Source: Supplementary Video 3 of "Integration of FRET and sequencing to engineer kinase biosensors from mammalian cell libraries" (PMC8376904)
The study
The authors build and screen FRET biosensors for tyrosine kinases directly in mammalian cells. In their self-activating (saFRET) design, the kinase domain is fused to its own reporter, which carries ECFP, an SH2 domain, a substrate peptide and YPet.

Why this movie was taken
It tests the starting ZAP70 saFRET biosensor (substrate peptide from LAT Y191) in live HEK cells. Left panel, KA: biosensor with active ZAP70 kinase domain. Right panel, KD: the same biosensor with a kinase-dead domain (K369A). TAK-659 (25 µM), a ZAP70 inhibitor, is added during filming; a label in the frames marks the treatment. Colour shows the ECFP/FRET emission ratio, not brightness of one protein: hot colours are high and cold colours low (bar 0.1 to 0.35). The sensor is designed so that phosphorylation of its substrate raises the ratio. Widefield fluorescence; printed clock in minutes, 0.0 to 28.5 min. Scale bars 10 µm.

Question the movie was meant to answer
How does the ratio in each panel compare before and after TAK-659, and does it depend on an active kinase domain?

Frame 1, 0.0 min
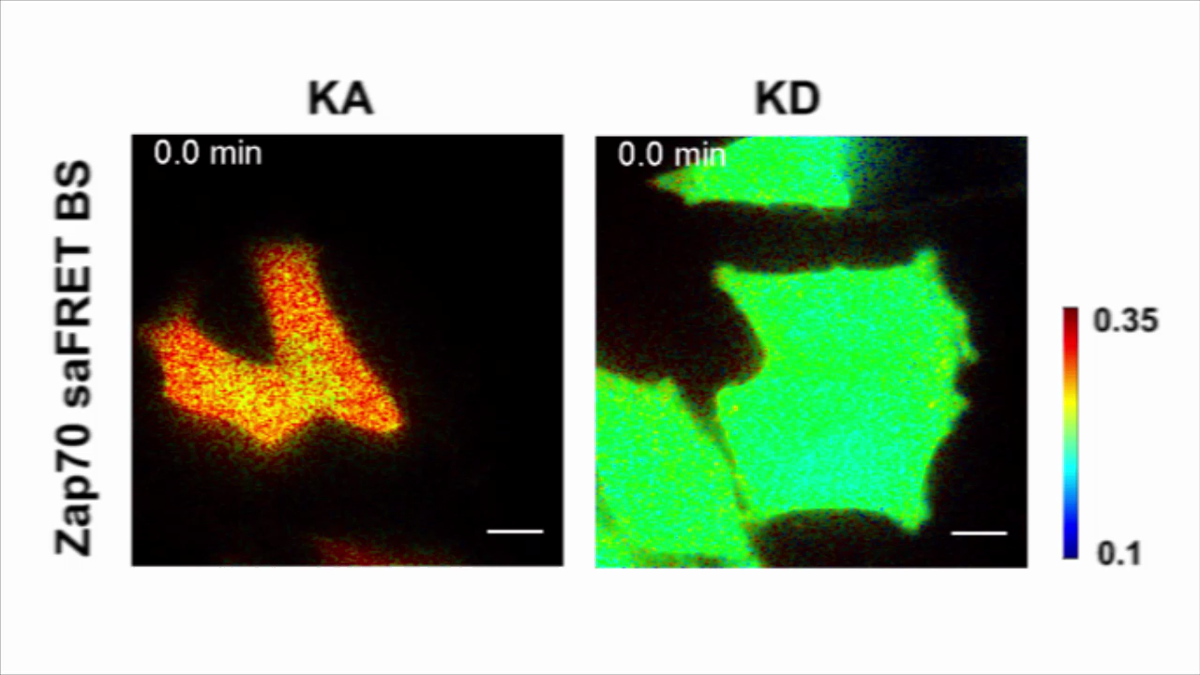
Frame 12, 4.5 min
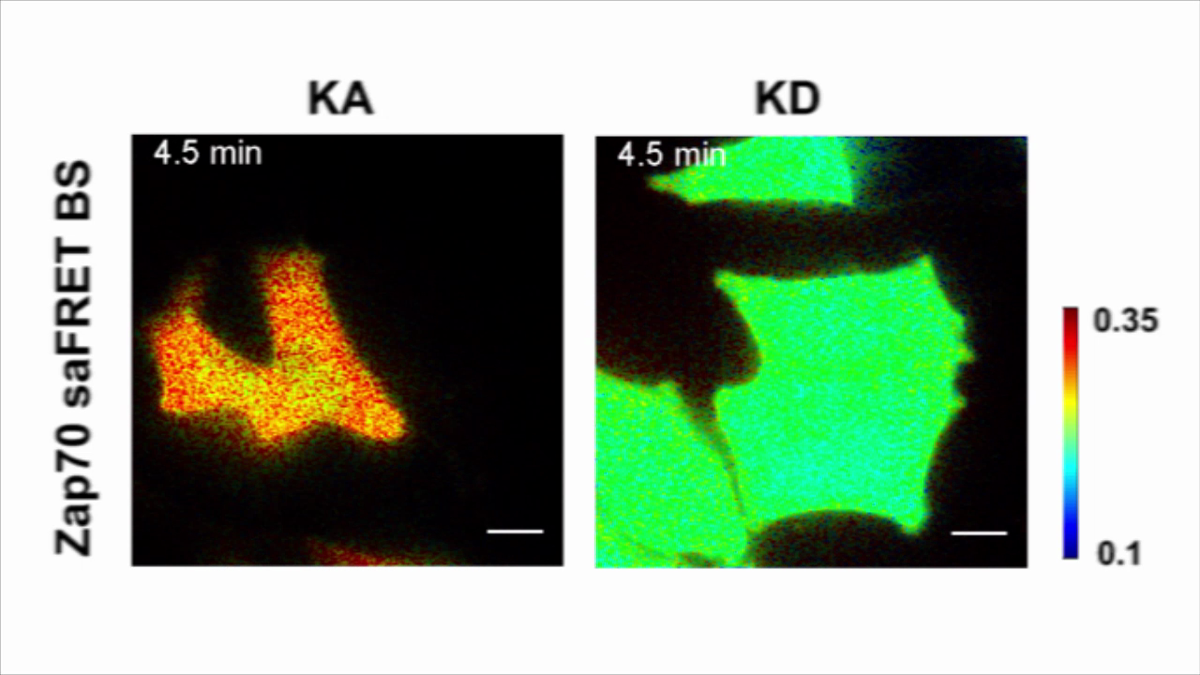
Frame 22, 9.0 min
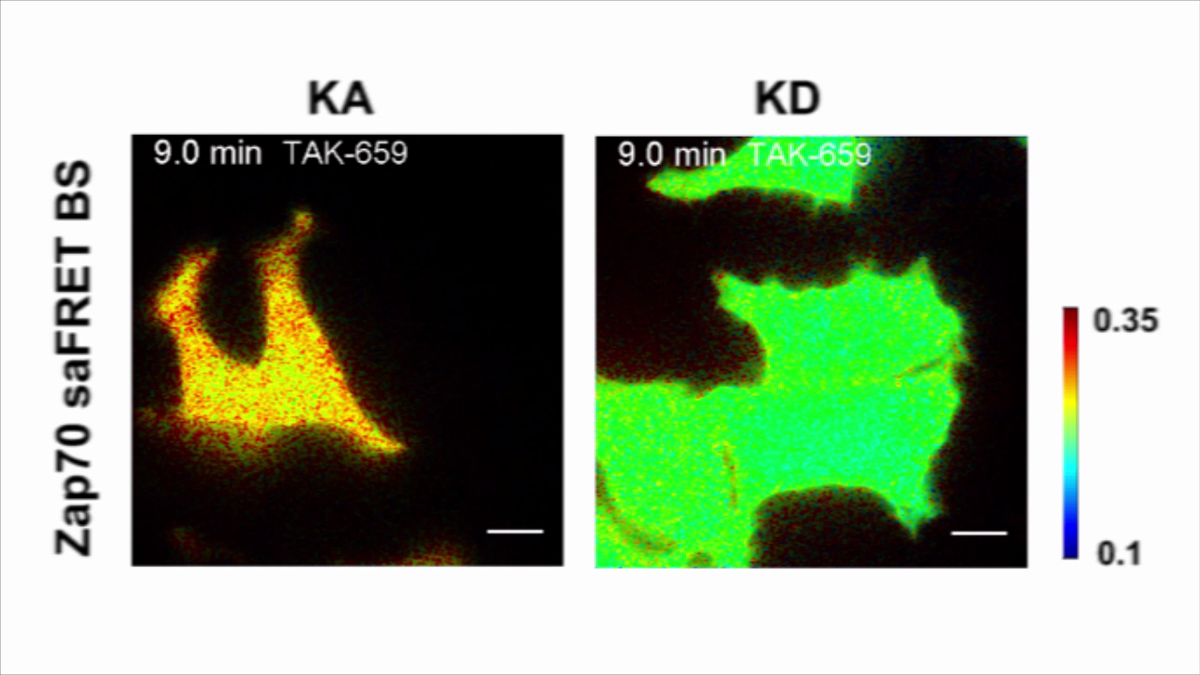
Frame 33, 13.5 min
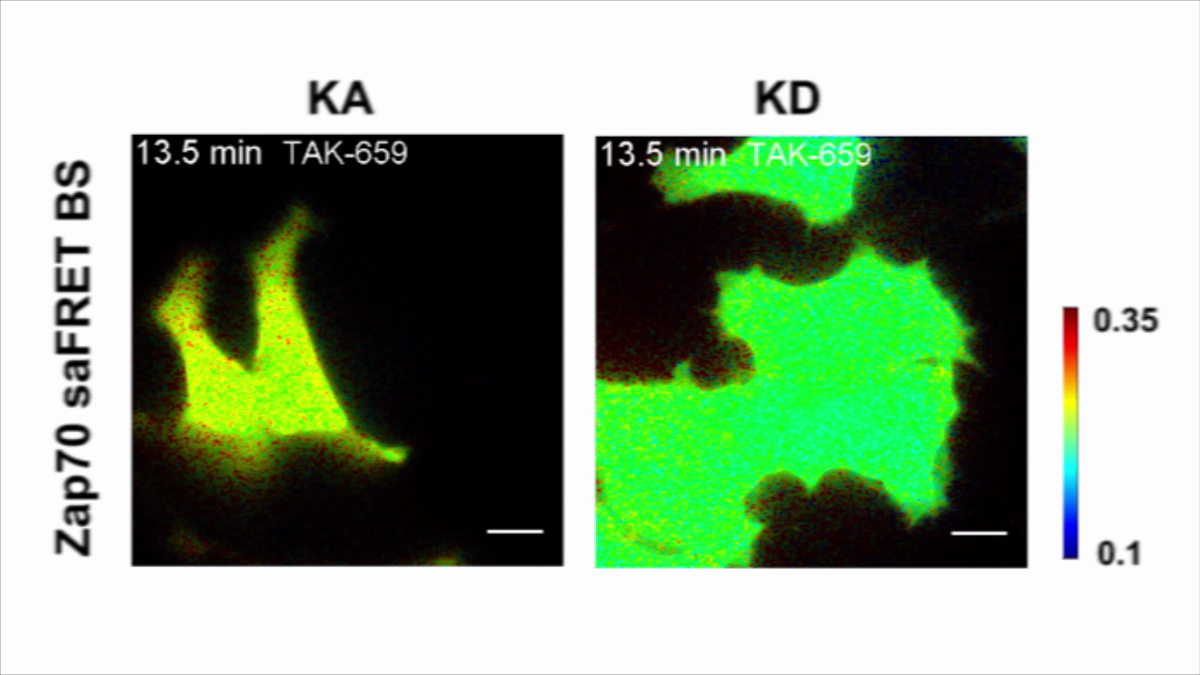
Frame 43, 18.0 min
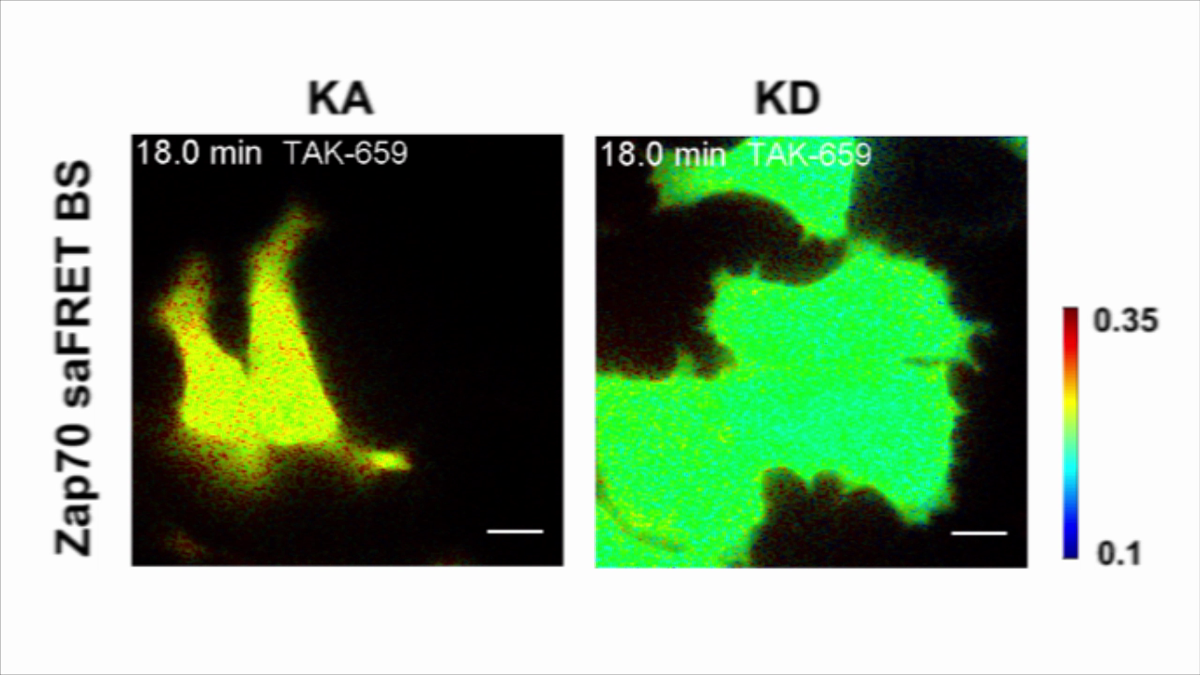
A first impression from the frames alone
Edges in both fields change within one 1.5 min interval after the TAK-659 label. Seen: from 0.0 to 6.0 min the margins are almost static. Between 6.0 and 7.5 min, KA arms narrow and a thin process rises from the right arm. In KD, the topmost cell's lower edge becomes concave, the upper cell's top edge scallops and the lower bay deepens. Inference: this abrupt onset in separate fields is harder to explain as ordinary motility and points to a shared cause: osmotic or mechanical effects of addition, solvent, or an off-target drug effect. KD cells take part, so sensor catalysis is not required. A refocus at the same time could sharpen edges but does not explain new bays that keep developing. This qualifies the summary's view that a drug-addition cause is only weakly supported.

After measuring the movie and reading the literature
Cell edges jolt when kinase inhibitor is added
Around the moment a kinase inhibitor is added, human kidney cells suddenly reshape their edges in 8 of 9 filmed panels, with either of two drugs and also with a dead-kinase sensor, but no solvent-only film exists, so drug and handling cannot be told apart.

No vehicle-only or medium-only movie exists among those opened, so what the addition does to the cells cannot be assigned to drug, solvent or handling. What is seen is solid. In the kinase-dead field, edges sit at the measurement floor (1.7-2.0 px) for four steps, then move 4.5-4.9 px, about 0.85 µm, between 6.0 and 7.5 min; some 22% of the rim retracts and 12% protrudes by more than 5 px. Four of five edge regions join; the right edge hardly does. The active-kinase cells respond too, but start one step earlier, in the step ending in the first labelled frame, with a 7-8 px field shift. The two panels are thus not strictly simultaneous, as the first reader had it; they are probably separate recordings under one clock (inference).

Rim sharpness is flat and the kinase-dead field is saturated, so neither refocus nor colour explains that field, though its hue does shift slightly.

The same measure on the other HEK movies puts the largest change at 6.0-9.0 min in 7 of 7 further panels of Videos 1, 2 and 4. A stricter boundary measure keeps 8 of the 9 panels in all; SREYACI fails, and one PP1 panel is noisy. Fyn kinase-dead cells given PP1 respond 2.7-fold, though a late change there is nearly as large. Hence the sensor's own kinase is not needed (2 of 2 kinase-dead panels), and the response is not peculiar to TAK-659.

After the burst, cells differ: only 3 of 9 panels shrink and then exceed their starting area, and outcome does not sort by drug. Drug action on endogenous kinases (0.40) is suggested by the supplement, where 25 µM TAK-659 lowers the ratio of 2 of 3 kinase-dead sensors, and by one quiet 10 µM panel, which is coarse and already moving before addition. Handling or solvent (0.45) fits the immediacy and the likeness of two unlike drugs; the field shift supports it in KA but not in KD.

The paper pictures the outline change in Fig. 3b and plots only ratios; a reviewer mentioned morphology for other drugs. The nearest opened paper, PMC10579240, shows fast deformation after osmotic shock; what is left as new is a time-locked burst in this assay, of practical rather than conceptual interest. Deciding test: DMSO alone, medium alone and 5-50 µM TAK-659, imaged every 10 s in untransfected, membrane-dyed HEK cells.

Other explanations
1. Handling, temperature, flow, solvent or osmotic jolt: 0.45, alone or as main trigger. For: onset within about one step with both drugs; 7-8 px field shift at KA onset; osmotic shock deforms adherent cells and they settle within minutes (PMC10579240). Against: the shift is large in KA only; KD moves 2 px or less at its burst; the single 10 µM panel is quiet. Not testable here.
2. Refocus: below 0.05 as sole cause. Rim sharpness flat in both main panels, bays keep developing. Against my view: in Fyn KA sharpness does rise at the event (5.4 to 7.1), so focus or cell rounding may contribute there; dark junction lines appear in KD at 7.5 min.
3. Chance motility: about 0.05. The shared window in 8-9 of 9 panels argues against it; the 1e-8 printed in a check is not a valid p value, because the window was chosen after seeing the data and panels may share dishes.
4. Mask artefact of changing ratio colour: probably inflates several active-kinase panels (SREYACI most); does not explain KD, which is saturated; Fyn KD brightens a little (228 to 240-245) but its bay visibly closes.
5. Loss of the fused kinase's activity: below 0.03 as sole cause; 2 of 2 KD panels respond.

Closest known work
PMC10579240, opened in passages: hyper- and hypotonic shock deforms adherent C2C12 cells, which settle within minutes. Same: fast shape change after a bath change. Differs: deliberate osmotic shock, other cell, no kinase drug.
PMC8376904, the source, opened: same cells and drug; shape change pictured, not measured; reviewer comment concerns other drugs.
PMC3534684, abstract only: imatinib makes NBTII cells highly spread; acute timing not checked.
PMC5352193, PMC6106053, abstracts only: TAK-659 as SYK or SYK/FLT3 inhibitor; no HEK edge response in the abstracts.
Left as new: only the measured, time-locked edge burst at TAK-659 or PP1 addition in HEK cells, including 2 kinase-dead panels. Not found in 7 searches, a limited search.

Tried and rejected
Refocus by rim gradient: no jump in the main panels; a rise in Fyn KA. Registration search of ±4 px saturated in KA, so repeated at ±12 px and by region: burst remains. Two thresholds: 8 of 9 panels hold, SREYACI fails. A shared 'retract then re-spread' course was rejected: area dips then ends above baseline in 3 of 9 panels (main KA, main KD, PP1 EGTYHWF); TAK WT, TAK SREYYDM and PP1 WT grow with no clear dip; Fyn KA, Fyn KD and SREYACI end smaller. So aftermath does not sort by drug, and I withdraw that argument for drug action. 'Later label, later peak' was also withdrawn: Video 2 carries the 7.5 min label and peaks at either step. Video 7 as dose control: weak; TAK 10 µM index is 2.8-2.9 early and falls to 2.0, and the staurosporine panel already changes in the unlabelled 15 min frame, so its label may lag. Video 5: unusable.

